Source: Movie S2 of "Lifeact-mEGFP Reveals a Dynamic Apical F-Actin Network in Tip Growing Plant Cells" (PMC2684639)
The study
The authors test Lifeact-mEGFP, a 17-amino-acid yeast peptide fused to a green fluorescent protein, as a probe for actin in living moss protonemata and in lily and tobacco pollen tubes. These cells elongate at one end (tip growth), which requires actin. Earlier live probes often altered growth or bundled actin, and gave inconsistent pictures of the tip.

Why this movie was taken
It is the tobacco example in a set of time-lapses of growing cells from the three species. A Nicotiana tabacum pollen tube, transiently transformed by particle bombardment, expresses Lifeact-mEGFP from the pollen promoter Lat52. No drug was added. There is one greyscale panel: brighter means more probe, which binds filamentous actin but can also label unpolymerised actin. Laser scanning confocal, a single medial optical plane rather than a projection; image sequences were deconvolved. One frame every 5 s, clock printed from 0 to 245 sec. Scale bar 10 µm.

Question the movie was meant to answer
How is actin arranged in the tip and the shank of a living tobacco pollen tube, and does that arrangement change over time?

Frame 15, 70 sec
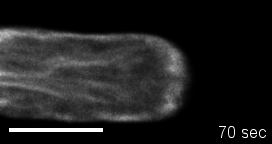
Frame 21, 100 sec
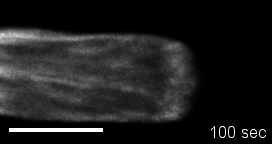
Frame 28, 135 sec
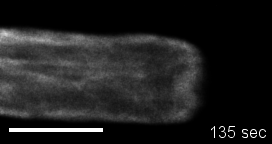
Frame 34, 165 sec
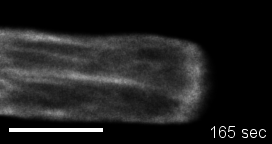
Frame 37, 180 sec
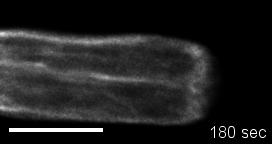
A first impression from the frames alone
The apical band cycles like a sawtooth: it recovers abruptly and fades slowly. Seen: the band recovers within one or two frames (about 40-50 s, 135-140 s, 215-220 s) but weakens over tens of seconds (about 80-120 s and 170-215 s), while the shank label does not follow. Inference: a smooth rhythm would not give this asymmetry. It suggests a relaxation process, such as a threshold burst of membrane nucleation (formin, ROP GTPase, calcium or pH dependent) followed by gradual disassembly or dilution by new membrane. The notes describe the rhythm but not what its asymmetry implies. About three cycles in one cell make this provisional.

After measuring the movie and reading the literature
Pollen-tip actin rises and falls; sawtooth unproven
In one growing tobacco pollen tube (1 of 1 filmed) the actin band at the tip brightened and dimmed through three dips about 80-90 seconds apart, but it faded clearly more slowly than it recovered in only two of three cycles by one measure and one of three by another, and part of the change tracks blurring at the tip edge.

The decisive tests could not be run: there is one tobacco tube, one optical plane, one frame per 5 s, and no membrane dye, free-GFP apical time course or signalling reporter. Nucleation, calcium, pH and ROP explanations stay untested.

Pollen tubes extend at one end, and the actin just behind that end is thought to be built and dismantled in step with secretion. The first reader noticed that the bright cap in this tube weakens and returns, and proposed a sawtooth: sudden recovery, slow fading.

The waxing and waning is there. In a shell beneath the apical edge, the band-to-shank ratio falls to about 1.0 at 30-40 s, 0.92 at 120 s and 1.0 at 210 s, and returns to about 1.3 between. An 83-s component exceeds autocorrelated noise (p = 0.016), though a wide apical box shows almost no repeat and the two half-domes agree only modestly. The shank does not share it.

The shape is less clear. The steepest 5-s steps are recoveries ending at 45, 140 and 220 s, as described, and steepest 10-s rises exceed falls in 3 of 3 cycles for shell ratios. But by 20-80% times the fall is slower than the following rise in 2 of 3 cycles for the ratio, and clearly in 1 of 3 for the raw band. Recovery took under 10 s in 1 of 3. The third fall starts within one frame. A formal asymmetry test gives p of 0.05-0.15 for shell and tip-fixed measures, 0.44 in a wide box; only the peak of the shell, at one-frame lag, is convincing. The test catches a synthetic 10-s-rise sawtooth in 98% of runs and a 20-s one in 75%. The real skew lies between those and a symmetric wave: a strict sawtooth is unlikely, a mild one open.

What dims is also uncertain. When the band is weak, the apical edge is blurrier and the haze ahead wider; edge terms with a trend explain 28-43% of variance. That could be a tilting tip, or simply how a faint band looks. Signal over the outer 4.8 um changes by 11%, against 19% for the band, so some change in amount is likely.

No other movie shows tobacco. Lily has no fast-rise bias, moss some, and a drug-arrested lily tube fluctuates as much.

The paper describes the network as variable, without trace or time constants; its two tobacco figures were checked. Asymmetric growth waveforms are already noted in lily. What remains is one suggestive tube.

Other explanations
1. True relaxation cycle (threshold nucleation burst, slow disassembly or dilution), about 15%. For: steepest slopes are rises in 3 of 3 cycles for shell ratios; peak-shell skew grows after edge terms are regressed out (0.51 to 0.83); dropping any one rise leaves skew 0.41-0.65. Against: slower fall in only 2 of 3 (ratio) or 1 of 3 (raw) cycles; box, raw and wide measures not significant; band and box skew shrink after the regression (0.44 to 0.30, 0.38 to 0.12). The nucleation step was not tested.
2. Mainly focus or apex tilt through one medial plane, about 15%. For: edge broadening and haze at troughs. Against: lateral walls and shank stay steady; integrated dome signal changes. A brighter band itself sharpens the edge, so the 28-43% is an upper estimate.
3. Band moving back from the tip rather than losing actin. Depth varies, 1.3-2.1 um, but is only weakly anticorrelated with brightness (r = -0.27). A contributor at most; the paper itself says distance from the tip varies.
4. Coloured noise, about 5%. AR(1) p = 0.014-0.016 for rhythm but 0.06-0.09 for skew: it can explain the asymmetry better than the rhythm.
Frame-wise deconvolution or display scaling: the steady shank argues against whole-frame scaling; blind deconvolution of local contrast cannot be excluded (Methods).

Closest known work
Nearest opened: PMC6092427 (passages): lily growth-rate oscillations; says actual cells often show asymmetrical waveforms and models them with a two-component oscillator; period 39 s. Same: left-right asymmetry in a tip-growth cycle. Left as new: a possible asymmetry in apical actin signal, in tobacco, in 1 tube, not established.
PMC2684639 (opened): same movie; variable apical network, no waveform.
PMC5371762 (opened passages): lily; alkaline band leads growth and is proposed to drive ADF-dependent fringe turnover. No actin-band waveform in passages read.
PMC5540898 (opened passages): low-level Lifeact-YFP in tobacco shows a fringe about 5 um from the apex and could not clearly detect filaments ahead of it; here the band peak is 1.3-2.1 um deep. No time cycle in passages read.
PMC7744591, PMC6321563 (opened passages): reviews of apical actin, membrane nucleation and dynamic fringe.
PMC5698331 (opened passages): models ROP1-exocytosis feedback; cites Fu 2001, Hwang 2005 and Gu 2005 on tip F-actin and oscillating ROP activity.
PMC6258422 (abstract only): formins nucleate apical actin from the membrane.
Lovy-Wheeler 2006 (PMC1560910) and PMC1266427 (tried as Hwang 2005) were not in the open collection, so the papers most likely to hold an actin time course are unread; oscillating tip actin ahead of growth is from memory.

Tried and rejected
Spliced or repeated frames: none, mean frame differences 5.1-7.3. Bleaching: slow shank decline only; ratios and detrending used. Growth pulses locked to band: correlation depends on lag and edge threshold; 5-s, 0.1-um sampling is coarse at 25 nm/s. Band depth as the main variable: r = -0.27. One rise driving the result: dropping any one leaves skew 0.41-0.65 for the band, so this criticism of the sawtooth failed. Lily and moss as replicates: different actin geometry, and little growth in two. Seven measures at four lags were tested, so single p values near 0.05 carry little weight.

